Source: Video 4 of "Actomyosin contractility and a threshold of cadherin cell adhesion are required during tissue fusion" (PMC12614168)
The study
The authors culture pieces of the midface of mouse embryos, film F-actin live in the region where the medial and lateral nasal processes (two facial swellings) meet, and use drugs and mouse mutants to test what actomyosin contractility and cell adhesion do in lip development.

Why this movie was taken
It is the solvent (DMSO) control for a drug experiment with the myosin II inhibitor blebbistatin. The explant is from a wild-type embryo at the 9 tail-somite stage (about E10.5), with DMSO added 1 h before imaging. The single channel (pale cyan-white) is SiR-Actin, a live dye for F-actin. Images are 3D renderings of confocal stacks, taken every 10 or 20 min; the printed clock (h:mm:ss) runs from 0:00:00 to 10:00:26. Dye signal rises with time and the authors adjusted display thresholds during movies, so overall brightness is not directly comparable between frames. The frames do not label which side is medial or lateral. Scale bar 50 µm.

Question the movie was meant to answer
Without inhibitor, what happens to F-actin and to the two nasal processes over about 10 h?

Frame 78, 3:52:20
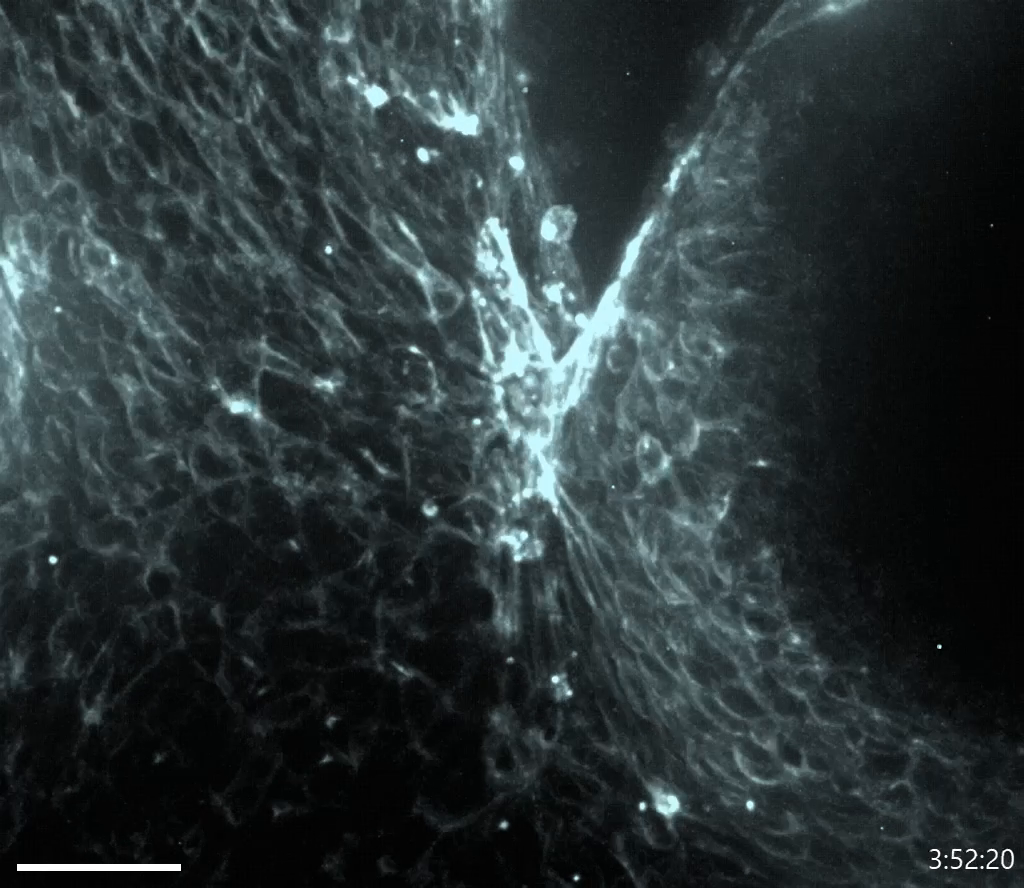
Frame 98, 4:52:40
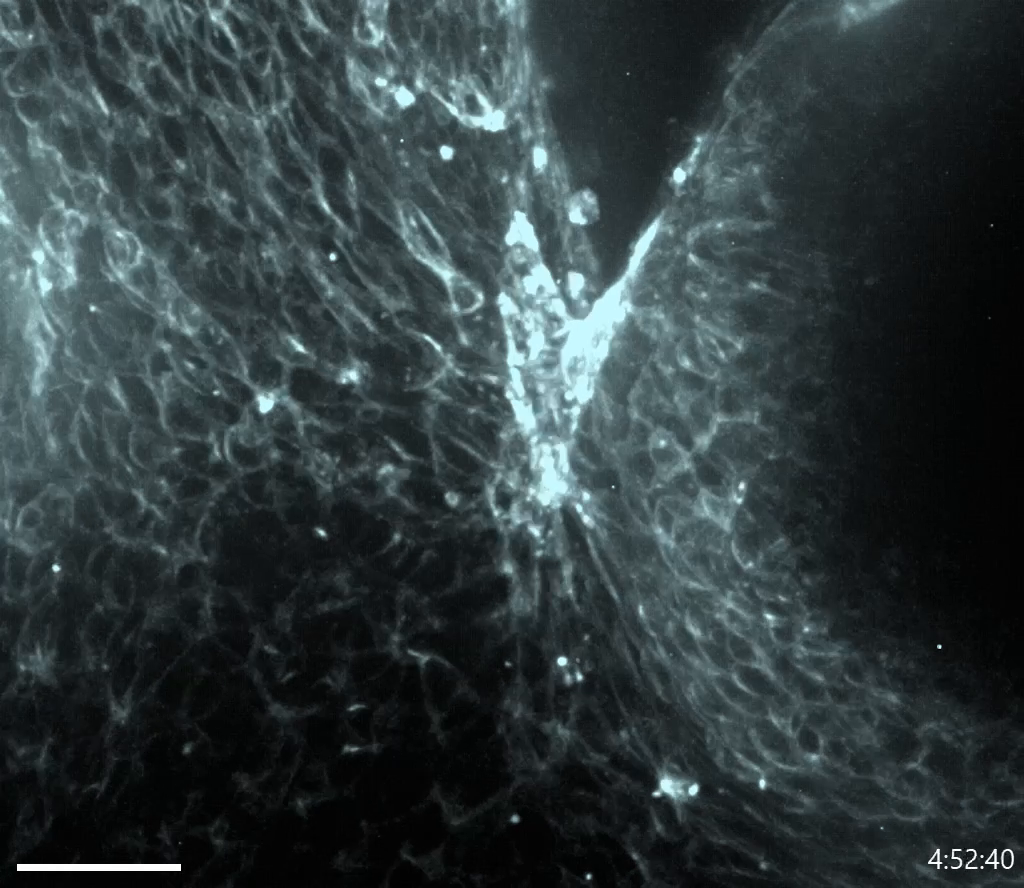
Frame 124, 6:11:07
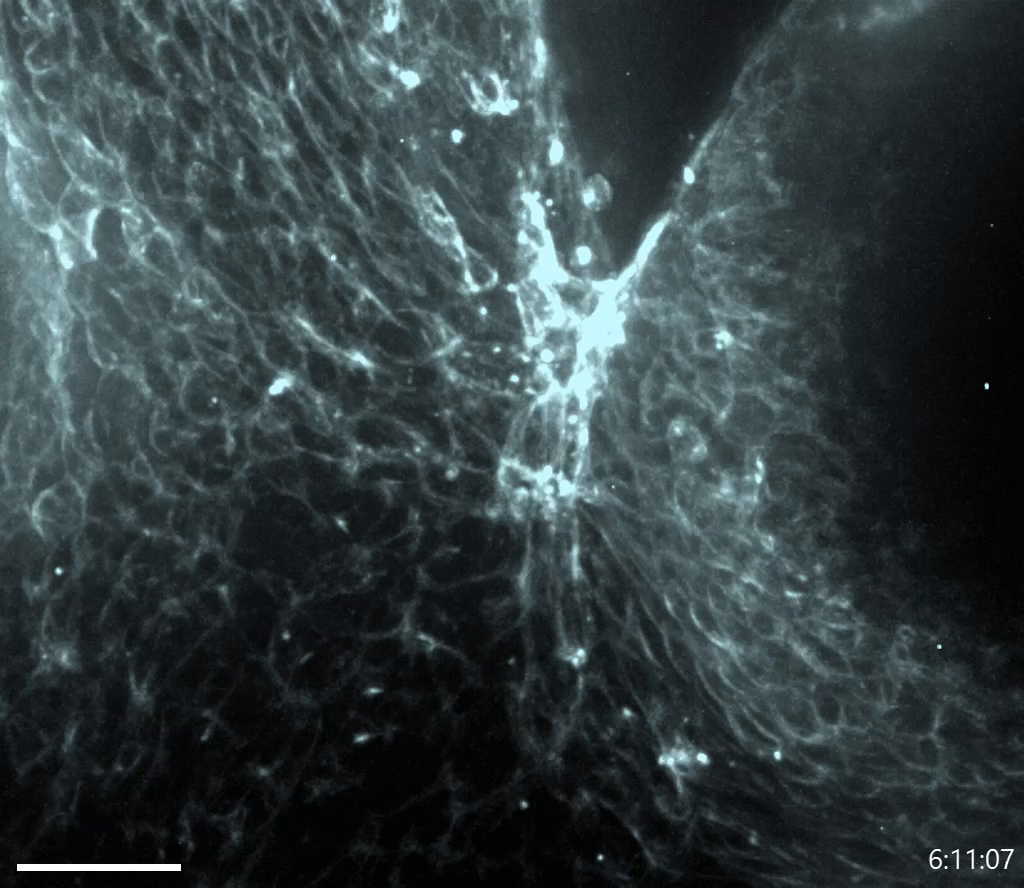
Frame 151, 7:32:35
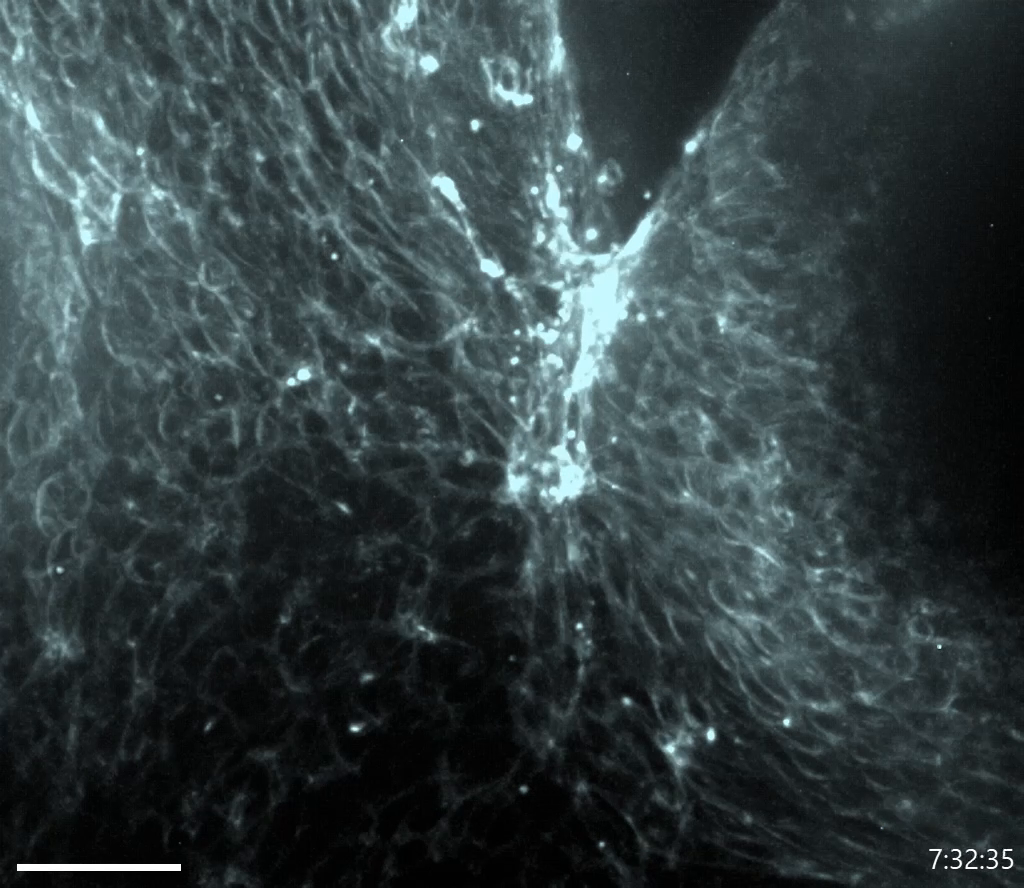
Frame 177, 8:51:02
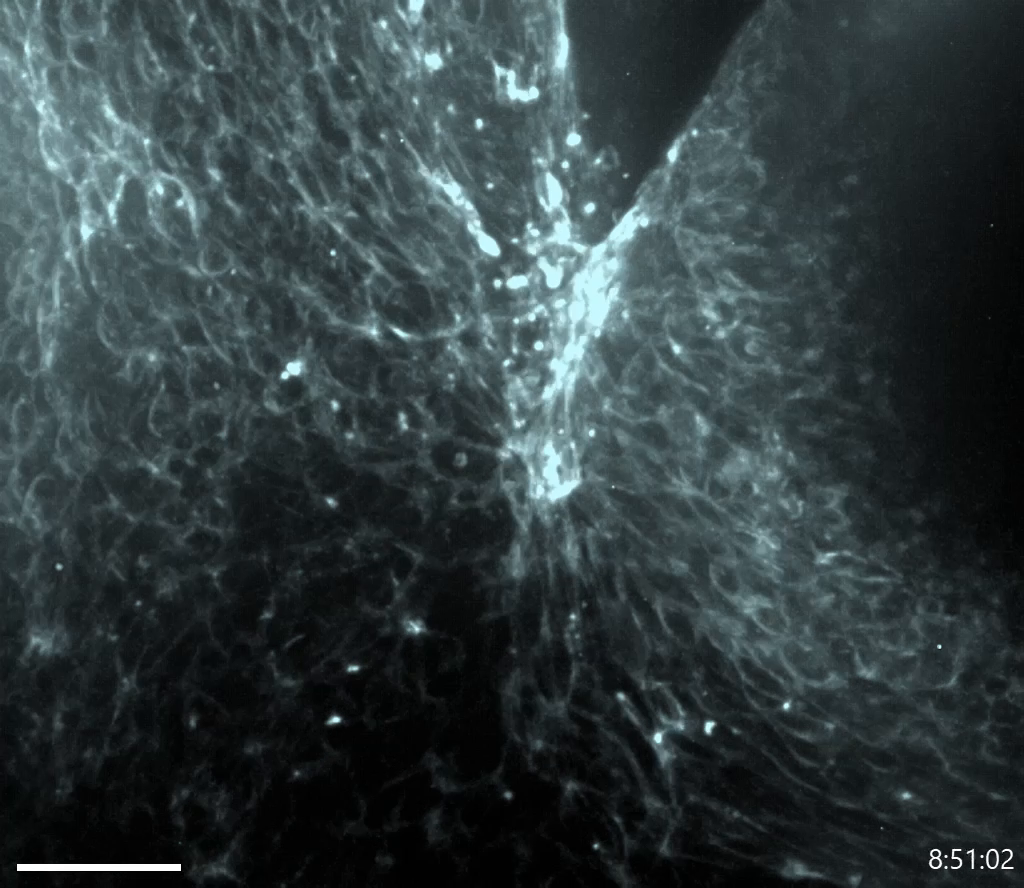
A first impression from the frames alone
The two margins remodel actin oppositely: a thick wedge on one side, a cable broken into foci on the other. Seen: the multi-strand process carries a straight cable until about 4 h. It turns into a beaded column by 4:52 and scattered round foci by about 7:30, while the opposing margin consolidates into a thick wedge and cable. Display changes affect both sides equally, so they do not easily explain the contrast. Inference: the medial and lateral nasal epithelia may differ in tension, junction strength or cell loss. Imaging angle or depth could also contribute.

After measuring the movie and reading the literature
One explant: lateral actin breaks up sooner
In one cultured mouse face, bright actin on the lateral of two joining swellings opened into round spots at about 6 to 8 hours while the medial side still held a thick bright cable, but the medial side changed later too, and three other control movies did not repeat this greater loss on the lateral side.

The claim that the two margins remodel actin oppositely holds only as a two-hour contrast in one explant. Run on the other controls, the same coherence measure gave the reverse in all three, and the tests that would name a cause (cell tracking, a death marker, depth or a second view) cannot be done from this file.

In the upper lip the medial and lateral nasal processes (MNP, LNP) meet and their epithelia merge. Fig. 2B, made from this movie, identifies the beaded side as LNP and the cable side as MNP. The LNP does not begin with an intact cable. It carries round foci in the first hours, then a bright strand-like wedge at about 3-5 h. Between about 5:50 and 8:00 the upper wedge opens into foci. Its near-saturated area falls from 0.24 to 0.09 while the MNP stays at 0.17-0.20 and distant tissue is steady; shifting the dividing line by 3.7 µm preserves this. Coherence falls from 0.54 to 0.38 on the LNP and 0.62 to 0.52 on the MNP. Against this, foci rise proportionally as much on the MNP, two noisy continuity measures fall more there, and MNP brightness drops after 8 h.

A static bias repeats in part. The LNP is the less fibrous side at 7 of 7 times in Video 1 and 6 of 6 in mirrored Video 6, but 3 of 6 in Video 2, where MNP foci are already denser by about 7 h. Over the whole record MNP coherence falls more than LNP in Videos 1 and 2, and LNP coherence rises in Video 6. With blebbistatin (one movie) LNP strands shorten too, with few round foci.

My reading, an inference, is that actin-rich LNP surface cells round up or die in a region known for actin enrichment and apoptosis. The MNP's edge-on view may produce much of the static difference, and a jasplakinolide-based dye may add late foci. Tension, junction strength and cell loss were not measured.

The paper reports LNP enrichment, cables and, in adhesion mutants, F-actin-rich rounded cells. Its Fig. 2B stills show the contrast without comment. I found no text or plot of the timed break-up. The nearest other paper opened, on palate fusion, describes cables with extrusion. What remains new is small: one timed LNP break-up. More DMSO explants viewed en face from each side, with membrane and caspase labels, would decide it.

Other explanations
1. VIEW AND DEPTH. The MNP curves away, so its rim projects edge-on and stacks cells into a 'cable'; the LNP is seen en face. FOR: MNP darkens at its edge in Videos 1, 4, 5, 6; in Video 2, where it is more en face, the static bias is only 3 of 6. AGAINST: it does not by itself explain LNP near-saturated area more than halving in about 2 h, though tissue rotation was not measured. About 40% as main cause of the static side difference.
2. DYE OR CULTURE EFFECT. SiR-Actin is jasplakinolide-based. FOR: foci rise late on both processes in Videos 1, 2 and 4. AGAINST: foci are present at the first frames of Videos 4 and 6; a non-stabilising probe gave similar enrichment, but only in stills. About 25% as a substantial contributor to late foci.
3. BURIAL OF BRIGHT LNP CELLS INTO THE SEAM. FOR: the lower column merges with the junction. AGAINST: MNP near-saturated area rises by at most about 0.03 while LNP loses 0.15, so sideways transfer does not balance; depth was not measured. About 20%.
4. BUNDLE RUPTURE UNDER TENSION. FOR: a strand bridges the notch at 6:11-8:00 as the LNP opens. AGAINST: in the single blebbistatin movie LNP component length also falls, 74->12 µm, while coherence is kept (0.41->0.45) and foci go only 1.2->2.1 per 1000 µm2. One movie cannot settle it. About 15%.
5. DISPLAY CHANGE. Rejected for frames 118-160.
Figures overlap; several can act together.

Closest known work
PMC12614168 (source; opened): nearest. Same explants, LNP-biased actin, cables, apoptosis, and rounded F-actin-rich cells where adhesion is lost. What is left as new: a timed break-up of control LNP actin while the MNP stays bright, in one explant.
PMC4388528 (passages read): palate live imaging with cables at the shelf edges, F-actin-rich displaced cells and actomyosin-dependent extrusion. Same kind of behaviour; different tissue; no side difference in the passages read.
PMC9188751 (passages read): palate seam blebbing, apoptotic bodies, extrusion. Same kind; different tissue.
PMC7566916 and PMC13754217: openings in search results only, not opened.
Searches found no report of this MNP/LNP difference; subscription literature was not reachable.

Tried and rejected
Display scaling, duplicated frames and jumps: not the cause at frames 118-160. ROI shift and threshold: coherence and round-count direction survive. 'Opposite remodelling' as a lasting state: rejected, since MNP also declines. 'LNP first, MNP follows 5-7 h later' in Video 2, my own earlier wording: withdrawn, because MNP foci were already denser at frame 80 and LNP led at only 3 of 6 times. 'MNP declines less' as a general rule: withdrawn, 1 of 4 movies. Component-length and largest-component measures are noisy and went against the claim. Video 1, 2, 5 and 6 ROIs were fixed or linearly moved polygons, sampled at 6-7 times, with no shift test. One script gave no output and one stopped partway; the remainder ran in a check. Not possible: cell tracking, depth, death marker, statistics across explants.

